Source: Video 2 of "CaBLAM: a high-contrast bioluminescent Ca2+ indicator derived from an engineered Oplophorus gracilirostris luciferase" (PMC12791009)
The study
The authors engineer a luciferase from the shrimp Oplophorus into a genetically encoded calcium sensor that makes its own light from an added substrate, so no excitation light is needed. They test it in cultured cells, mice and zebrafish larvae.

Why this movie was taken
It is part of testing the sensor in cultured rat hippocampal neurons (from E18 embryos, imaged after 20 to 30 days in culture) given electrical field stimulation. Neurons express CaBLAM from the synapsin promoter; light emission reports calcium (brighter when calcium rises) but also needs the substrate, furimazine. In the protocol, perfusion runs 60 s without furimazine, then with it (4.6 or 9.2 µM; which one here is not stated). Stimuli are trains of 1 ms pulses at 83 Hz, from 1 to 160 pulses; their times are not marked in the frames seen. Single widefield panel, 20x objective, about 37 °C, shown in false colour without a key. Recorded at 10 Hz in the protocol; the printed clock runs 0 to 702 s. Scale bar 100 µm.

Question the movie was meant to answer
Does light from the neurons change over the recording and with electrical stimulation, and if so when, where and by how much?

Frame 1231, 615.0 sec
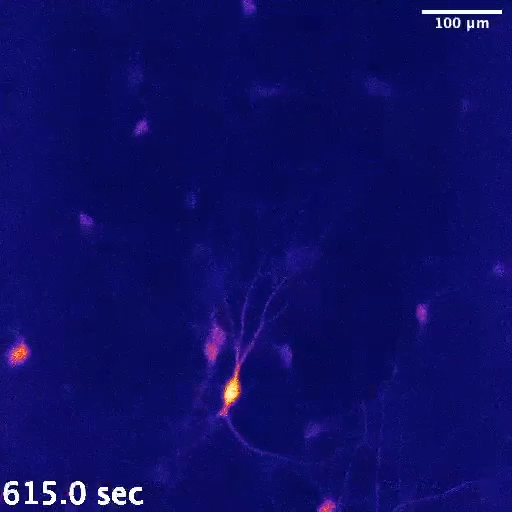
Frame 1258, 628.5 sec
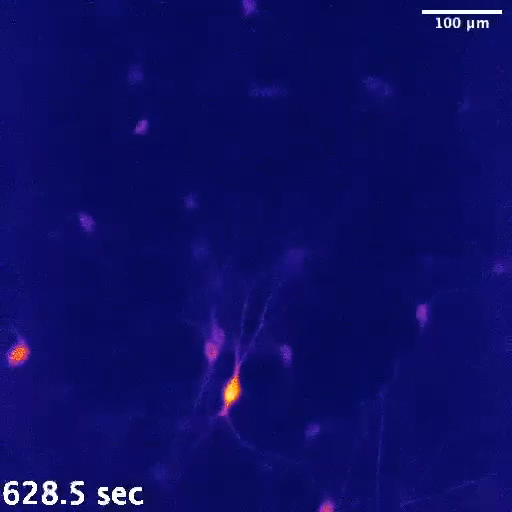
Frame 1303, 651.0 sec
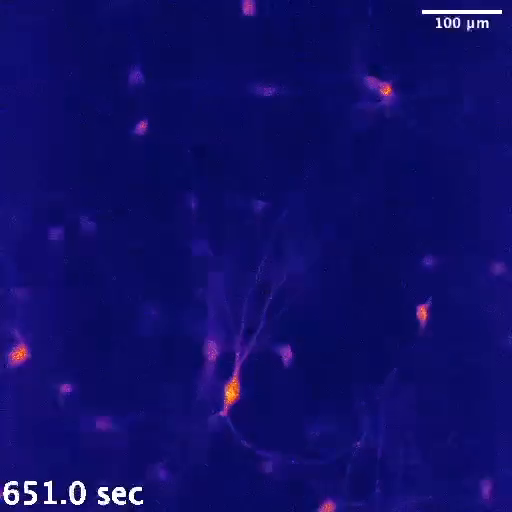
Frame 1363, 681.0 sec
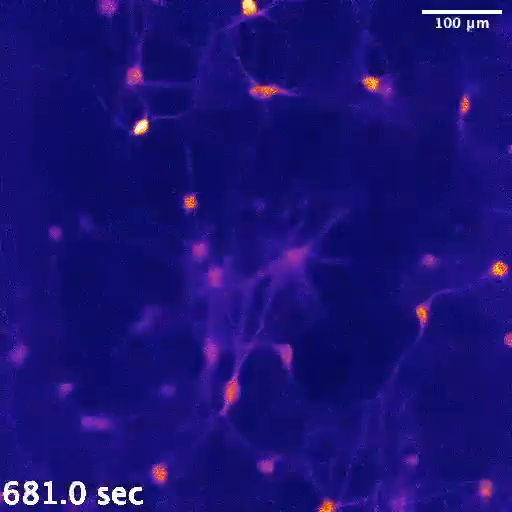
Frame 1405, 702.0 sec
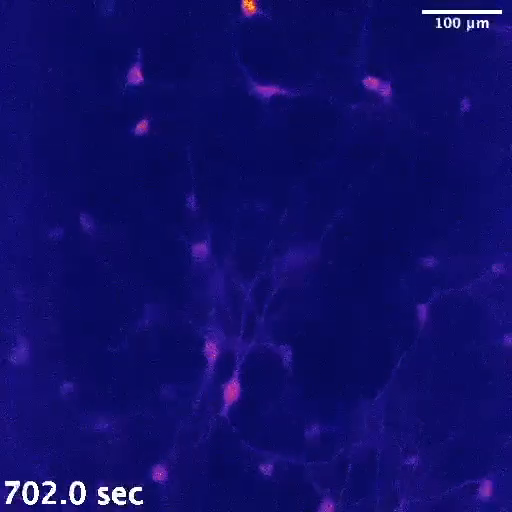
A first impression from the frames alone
The soma loses its prolonged calcium signal in two steps, each following a train, instead of decaying smoothly. Seen: after the sixth train the soma falls only slightly up to 628.5 s. The kymograph shows a small gain at the seventh train, lasting roughly 8 to 10 s, then an abrupt fall to a lower plateau near frame 1288. A second fall follows the eighth train and ends near the original resting glow, while neighbours respond strongly. Established: a passive calcium tail should decay without reference to the stimulus. Inference: each train may end or reduce a self-sustaining state, such as a plateau depolarisation with persistent channel opening or firing. Alternatively, each train may burn off local furimazine or inactivate CaBLAM. The fall comes seconds after the seventh onset, so it does not look like simple failure to spike.

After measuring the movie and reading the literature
A neuron's long afterglow ends near a train
One neuron stayed bright for about 80 seconds after an electrical train; its first apparent step down is mostly the ordinary end of its next response, and its last fall began at about the time of another train, but in this one cell only, so chance cannot be excluded.

The deciding tests, leaving out a train, recording voltage and reading the raw 10 Hz data, cannot be run here. The claim of two train-linked steps rests on one neuron and is narrowed to one fall.

After the 593 s train, 8 of 29 cells measured still have clearly raised light at 625-632 s; the spindle-shaped soma is the brightest. The 634 s train brightens it from about 193 to 213. Its fall near 643 s is shared: 23 of 27 responding cells reach half-fall between 643.5 and 651 s. The very sharp drop at frame 1288 may be exaggerated by compression, though the median cell does not show it. Whether the soma then lies below its expected decay depends on how colours are decoded: about 12 units below in one, none in the other. The first step is therefore not established as a triggered loss.

The second fall is real. The soma is nearly flat from 649 to 675 s (-0.27 per s), then falls at -1.41 per s and reaches rest by about 693 s. The best kink is at 673.5-675 s in both decodes and in raw luma, red and green, and the adjoining process of the same cell turns down too. The train at 675 s evokes no rise in this soma, while cells without raised light gain a median of 88. Against a tight link, resampling gives 664.5 to 682.5 s for the kink, and a hinge fitted to the smooth earlier tail improves the fit about as much, although it bends the other way. A spontaneous end near the train is not excluded.

Other cells do not support a rule. Of the 8 raised cells, only the soma both bends down within 3 s of the train and reaches rest. One stays near its plateau, two barely change, one was already falling, and three respond normally.

Raised cells more often fail to respond: 5 of 8 against 1 of 21 (p = 0.0025), but this weakens with other cut-offs and disappears for some, so it is a lead only. Calcium loading, slow clearance and lost excitability are untested explanations. Sensor or substrate loss fits less well, because the soma ends at rest and held steady beforehand.

The source paper does not discuss this. Fig. 2 plots other cells from the same field and seems to stop as the 634 s train begins. Persistent firing and depolarisation block outlasting a brief stimulus are known in hippocampal slices with carbachol (PMC10062487), and some end by themselves. What is left as new is one cell's fall near one train. I rate the interpretation as undecided.

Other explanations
1. The train ends a self-sustaining state (reader's view), about 15%. FOR: soma kink at train 8; the adjoining process of the same cell turns down at 675-676.5 s. AGAINST: of the 8 raised cells, only 1 (the soma) both bends down within 3 s of train 8 and reaches rest. (211,350) bends slightly at 672 s but stays at 114 to 108; (86,221) changes 44 to 41; (312,430) 37 to 38; the left-edge cell (19,353) also ends at rest but was already falling, with hinges at 670.5 or 681 s; (326,507), (422,313) and (286,353) respond instead. At train 7 no decode-independent loss remains.
2. Furimazine loss or CaBLAM inactivation, about 8%. AGAINST: near-constant light for 26 s, then a fall with no preceding burst; ends at rest, not below. FOR: resting light of some cells falls late (83 to 65, 77 to 54).
3. Compression or display artefact for the whole pattern, about 7%. It may sharpen frames 1288 and 1354, and the red channel is near clipping (240 of 255), but luma and green agree and the fall spans 12 sampled frames.
4. Scattered light: rises about 10 RGB counts in trains, the wrong sign.
About 20% is left for other causes.

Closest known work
Nearest: PMC10062487 (passages read): in rat CA1 slices with carbachol a 2 s depolarisation gives persistent firing for over 30 s in about 80% of cells and depolarisation block in a minority; without carbachol none was seen. Same: a prolonged state outlasting a brief stimulus, sometimes without spikes. Differs: voltage, slice, agonist. Left as new: calcium-linked light in culture without added agonist, and a fall at about the time of a later train in 1 cell.
PMC7072216 (passages read): long-lasting and self-terminating persistent firing in mouse CA1, which supports a spontaneous end.
PMC10604554 (passages read): retinal ganglion cells keep high calcium with lost spikes during high-frequency stimulation, but recover immediately after it.
PMC6005175 (passages read): calcium plateau in hippocampal cultures after 3 h low magnesium.
PMC11452489 (passages read): spontaneous plateaus, calcium half-width median 0.33 s.
Knauer and Yoshida 2019 (switching between persistent firing and block) is cited there but was not opened.

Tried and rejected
First step as a triggered loss: shared response end, decode-dependent residue. One exponential over all non-transient frames: poor (rmse 5.0; residuals -5 then +3 at 649-675 s). Straight-line extrapolation: decode dependent. Saturation: no ROI pixel at or above 250 in the sampled frames, though the 594-603 s peak is close to white. Tight kink timing: bootstrap interval 664.5-682.5 s, and a placebo hinge of similar size. A general rule across raised cells: 1 of 8. Non-response of raised cells as a firm result: depends on cut-off. Omitted-train, voltage and raw-data tests cannot be run here.

